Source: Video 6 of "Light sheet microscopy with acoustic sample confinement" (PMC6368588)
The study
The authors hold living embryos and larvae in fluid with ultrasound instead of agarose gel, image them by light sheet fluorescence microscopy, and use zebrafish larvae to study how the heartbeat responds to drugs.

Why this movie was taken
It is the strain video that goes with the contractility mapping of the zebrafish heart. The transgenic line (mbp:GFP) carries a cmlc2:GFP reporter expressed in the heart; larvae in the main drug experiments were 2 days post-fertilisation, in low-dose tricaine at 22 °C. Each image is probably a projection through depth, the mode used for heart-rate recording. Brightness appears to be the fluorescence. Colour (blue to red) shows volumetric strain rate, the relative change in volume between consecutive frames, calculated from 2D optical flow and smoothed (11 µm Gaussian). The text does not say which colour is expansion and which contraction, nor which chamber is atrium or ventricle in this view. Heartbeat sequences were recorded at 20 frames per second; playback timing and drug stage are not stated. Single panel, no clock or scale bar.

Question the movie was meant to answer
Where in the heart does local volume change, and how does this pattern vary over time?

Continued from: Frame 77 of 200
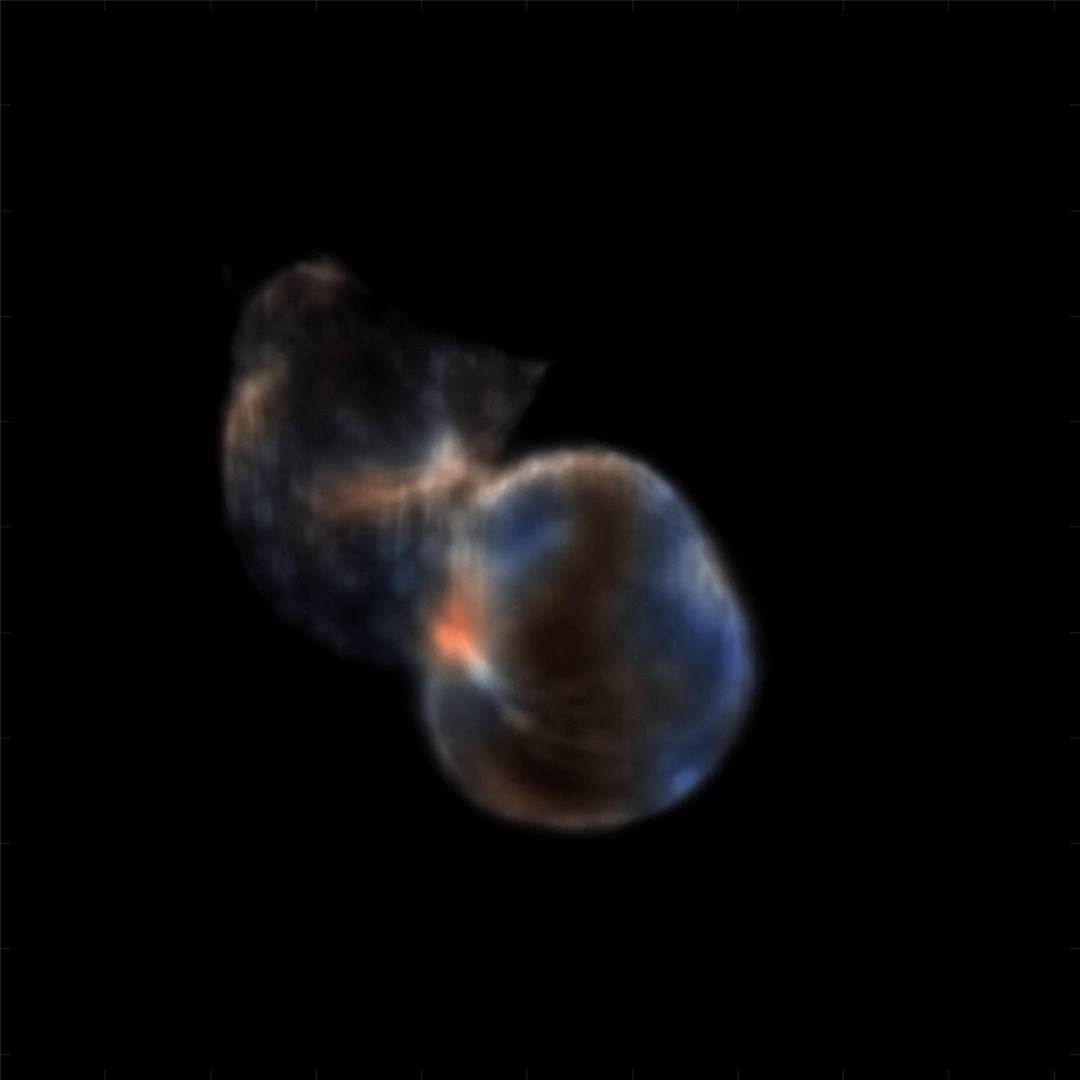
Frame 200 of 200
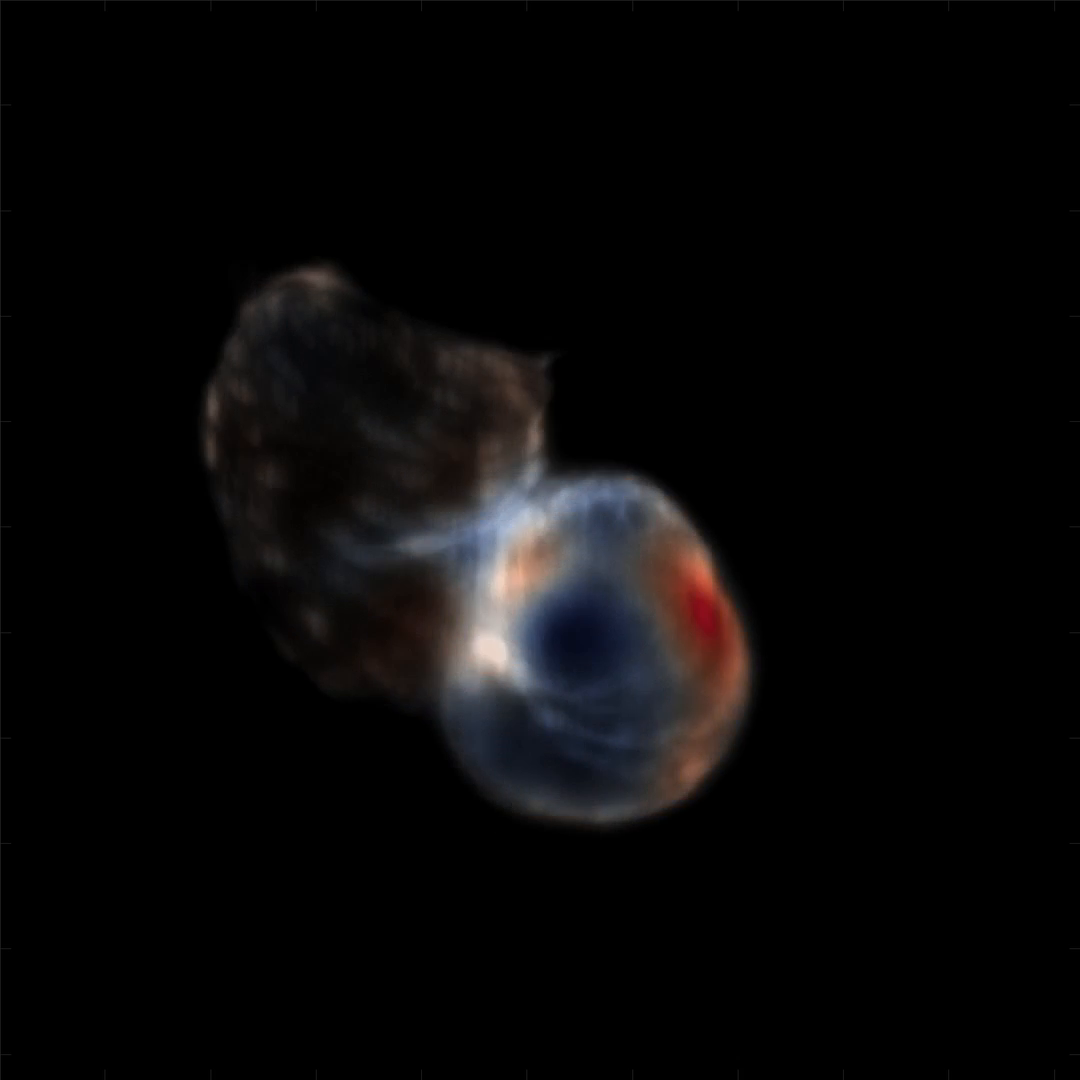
The heart is still cycling without visible change: the late-filling state of frame 77 recurs two frames before the end with almost the same shape and strain map. Thirteen beats took 121 frames, or 9.3 frames each, again about 129 per minute at 20 Hz. Both chambers still reach the same fullest and emptiest projected sizes, within about 3%. Pacing, conduction and contractility therefore show no sign of drifting.

In the last beat, the atrium empties into the enlarging ventricle, then refills as systole begins. The ventricular interior takes the contraction sign while a strip beside the canal still expands. Tissue on the same side of the ventricle also relaxes late, so it may run behind its neighbours and be stretched by them first. I cannot show that the early-systolic strip and the late-relaxing patch are the same muscle, and canal muscle sliding through the projection could look similar.

The far wall again follows the interior rather than mirroring it exactly: both carry the contraction sign at systolic onset, and only one frame later does the far wall reverse strongly. That short delay is consistent with regional timing, thickening or rotation as the canal side is pulled toward it.

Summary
The larval zebrafish heart works as two muscular pumps in series. In other work, inflow pacemaker cells start each beat and conduction slows at the atrioventricular canal (PMC8558220), so the atrium empties before the ventricle contracts. This movie shows that order, with chamber identities inferred from shape and sequence. The presumed atrium is emptiest at frames 1–2, which hold the same image, and is already refilling by frame 3. From about frame 3 to 8 the ventricle shortens, losing nearly half its projected area, its canal side travelling toward a nearly stationary far wall while the atrium stretches into the vacated space. At frame 9 most ventricular muscle takes the strain sign I assign to expansion; by frame 10 the atrium is contracting and the ventricle is visibly enlarging, and it is full one frame later. The cycle repeats about 21 times by frame 200, at roughly 9.3 frames per beat: 0.47 s, or 129 per minute, if frames are 20 Hz recordings. No dropped beats or progressive dilation appear, and fullest and emptiest chamber sizes stay within about 3%, so pacing, conduction and contraction look stable over these 10 seconds.

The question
The movie answers it partly. Projected strain is strongest in the ventricle, above all in its middle and far wall. The atrium mostly shows weaker strain, except near its crease and canal. The ventricular interior has the presumed contraction sign in systole (frames 5, 41, 200) and the opposite sign during filling (frames 9–11). The far wall reverses within about one frame of systolic onset, and a canal-side strip appears to lag. This pattern recurs each beat. The sign assignment is well supported, because each chamber's average sign follows its change in projected area. However, 2D flow cannot separate volume change from twisting, folding or sliding. About nine frames per beat also limits the map: the largest one-frame enlargement of the ventricle, about 40% in area (frame 11), shows only weak average strain. True local volume change therefore remains unproven.

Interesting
The canal travels toward the far ventricular wall in systole as the atrium enlarges (frames 3, 5, 8). Ventricular shortening may help draw the atrium open, like a piston. I am confident of the motion, less so of the suction. Tracking 3D landmarks and labelled blood cells, then weakening ventricular contraction, would test it.

A strip beside the canal keeps expanding as the interior starts contracting (frames 5, 41, 200), and tissue on the same side relaxes late (frames 9, 46, 74). Slow activation or passive stretch could explain this; confidence is low to moderate, because the two patches may not be the same muscle and canal muscle also moves through the projection. Fast voltage or calcium imaging alongside 3D strain would separate them.

The ventricle takes the expansion sign while still small and the atrium is still full (frame 9), and gains about nine tenths of its projected area as the atrium shrinks. Atrial contraction may therefore supply most of the filling, as in adult zebrafish (PMC5278526); confidence is moderate. Measuring 3D chamber volumes and canal flow with and without atrial contraction, for example in weak atrium mutants, would test it, though their ventricles are underdeveloped (PMC5679653), which favours acute optogenetic silencing.

